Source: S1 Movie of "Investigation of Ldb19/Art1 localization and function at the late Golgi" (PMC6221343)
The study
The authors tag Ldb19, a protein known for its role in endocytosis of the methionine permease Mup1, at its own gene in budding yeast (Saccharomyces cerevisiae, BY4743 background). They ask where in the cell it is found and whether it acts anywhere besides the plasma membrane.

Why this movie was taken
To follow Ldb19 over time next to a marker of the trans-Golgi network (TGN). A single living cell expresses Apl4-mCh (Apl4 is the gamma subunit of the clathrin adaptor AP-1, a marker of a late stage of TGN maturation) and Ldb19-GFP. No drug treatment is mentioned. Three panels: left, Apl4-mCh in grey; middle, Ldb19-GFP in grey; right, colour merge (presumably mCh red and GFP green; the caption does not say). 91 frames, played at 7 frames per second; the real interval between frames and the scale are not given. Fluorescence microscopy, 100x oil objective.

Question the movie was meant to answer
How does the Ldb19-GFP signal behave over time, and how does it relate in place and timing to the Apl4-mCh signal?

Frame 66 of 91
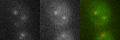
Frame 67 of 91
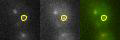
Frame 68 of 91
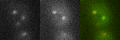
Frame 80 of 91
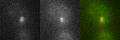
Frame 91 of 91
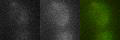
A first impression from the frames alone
Abrupt loss of Ldb19 from a membrane that keeps its AP-1. Seen: Ldb19 is a bright spot in frame 75, drops in frame 76 and is barely above cytosol by frame 77, while Apl4 stays and is still visible in frame 78. The other element keeps bright Ldb19, so bleaching or whole-field defocus cannot explain it. My notes record a similar sudden loss in frames 19-20. Ldb19 gathers over many frames on the opposite-flank element but goes within one or two here. Inference: release may be switch-like, for example through loss of a lipid or Arf cue, a modification of Ldb19, or departure of its cargo in a carrier. The real frame interval is unknown.

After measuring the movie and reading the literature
Ldb19 fades just before AP-1 at one spot
At one late-Golgi spot in one yeast cell, the arrestin Ldb19 faded about two frames (roughly 4 seconds) before the clathrin adaptor AP-1, but only two of five measured losses showed such a lead and nothing shows a switch-like release.

The tests that would establish a switch (full z-stacks, a faster frame rate, swapped fluorophores, mutants or acute inhibitors) cannot be run on this movie, and the one that can, the speed of the fall, came out against it.

The late Golgi of budding yeast is a set of short-lived membranes that collect clathrin adaptors and then break up. The reader saw Ldb19 vanish abruptly from one such membrane that kept its AP-1.

The dimming is real. Ldb19 falls from 52 in frame 75 to 28 and then 19, near the cytosol null, the second largest of 72 two-frame changes. The neighbouring element and panel mean are steady, which excludes bleaching and whole-field defocus. Ldb19 also fades more than Apl4: frames 77-79 keep 0.39 of Ldb19 and 0.76 of Apl4, so shared dimming alone does not fit. Its half-fall is 1.9 frames earlier [0.4-3.9], and equal timing plus noise gives that in 2.0% of simulations, uncorrected for the choice of event.

The stronger wording fails. Frame 75 is a single high frame; without it the Ldb19 fall takes 10-12 frames, and with it 6.7 [1.1-11.1], no faster than AP-1's 4.1 [0.4-9.7]. Apl4 drops by a third at frame 77 and is gone by frame 80. At frames 59-60 Ldb19 dipped at the same place and recovered. Of five falls fitted in this cell, Ldb19 clearly leads in two, is level in two, and one unreliable fit is reversed. The one clearly sharp Ldb19 loss is shared with AP-1. Frames 19-20 show a moving element.

The paper says both proteins often appear and disappear at about the same time, and Fig 2E plots what looks like the early left element of this movie, at about 2 s per tile. That makes the lag about 4 s. Fig 4 shows that Ldb19 puncta need Arf function but not AP-1, which permits separate departure without showing it. Staggered departure from maturing Golgi is known for other proteins.

Best reading: ordinary dissipation, with Ldb19 slightly ahead of AP-1 at this element (about 65%). Motion or overlapping elements is the main rival. The cause is untested, and the claim reaches no further than five falls in one cell. Whether Ldb19 regularly leaves first needs many aligned z-stack traces.

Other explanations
1. Motion or break-up with partial local loss of focus (about 15%). For: the Apl4 centroid shifts from x 14.8 to 12.4 and y 10.9 to 13.6 over frames 75-79 and its fitted amplitude falls from 83 to 53-62. Against, tested now: shared dimming should lower both channels alike, yet Ldb19 keeps 0.39 and Apl4 0.76 in frames 77-79, and Apl4 is undiminished in frame 76. Two overlapping elements of different composition remain possible. The methods passages read do not say whether the movie is one plane or a projection.

2. Switch-like release of Ldb19 alone (about 8%). For: the steep drop between frames 75 and 77. Against: fall no faster than AP-1's, slower still without frame 75, slow on the right element, the one clear sharp fall shared with AP-1, and a recovering dip at frames 59-60. No perturbation was filmed. Brefeldin A disperses Ldb19 puncta (Fig 4F-G), so an Arf cue is plausible, but its timing is untested.

3. Noise and compression alone (about 7%). For: the one-frame high at frame 75. Against: the lag survives dropping it (2.0-3.0 frames) and equal timing gives such a lag in 2.0% of runs.

4. Bleaching or whole-field defocus: excluded by the other element and the steady panel mean.

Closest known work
Nearest: PMC6221343 (source, opened): same cell and movie, roughly simultaneous appearance and disappearance. Left as new: only the short Ldb19 lead at frames 75-80 (and frames 75-91 on the right), which it does not report.

PMC6703704 (opened, passages): 4D imaging of the yeast TGN; clathrin and adaptors accumulate gradually, then fragment and scatter, with GGA and AP-1 sequential. Same kind of dynamics; the passages read do not mention Ldb19.

PMC13228508 (opened, passages; 2026 preprint): TGN proteins leave a cisterna at different times (Vps10 and Nhx1 before Kex2). Same kind of result, different proteins.

PMC4244573 (opened, passages): the arrestin Rod1 goes transiently to the TGN after glucose. Same family; a nutrient response over minutes, not departure from a single element.

Daboussi et al. 2012, cited by PMC6703704 and PMC13228508 for adaptor order: searched for, not found in the open collection.

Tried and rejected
Correction to my first version: it said all fitted lags had the same sign. Two further falls were then fitted and that no longer holds (2 of 5 clearly positive, one negative).

Top-right fall (27-38): the fit gives -3.1, but the trace follows shifting signal, and in frame 38 Apl4 is 40 with Ldb19 at 6, the opposite of what the fit implies; kept in the count, not trusted. Gaussian widths for weak GFP spots: unusable after frame 76. First bootstrap: coding error, its intervals discarded. Rise fits: Apl4 fits on two elements hit their limits, so the reader's test of rise against fall could not be settled. Ringed frames (11, 16, 17, 26, 42, 45, 67) were left out of the traces. Tests that could not be run: z-stacks, faster sampling, swapped fluorophores, PY or phosphorylation mutants, acute Arf or PI4P inhibition.

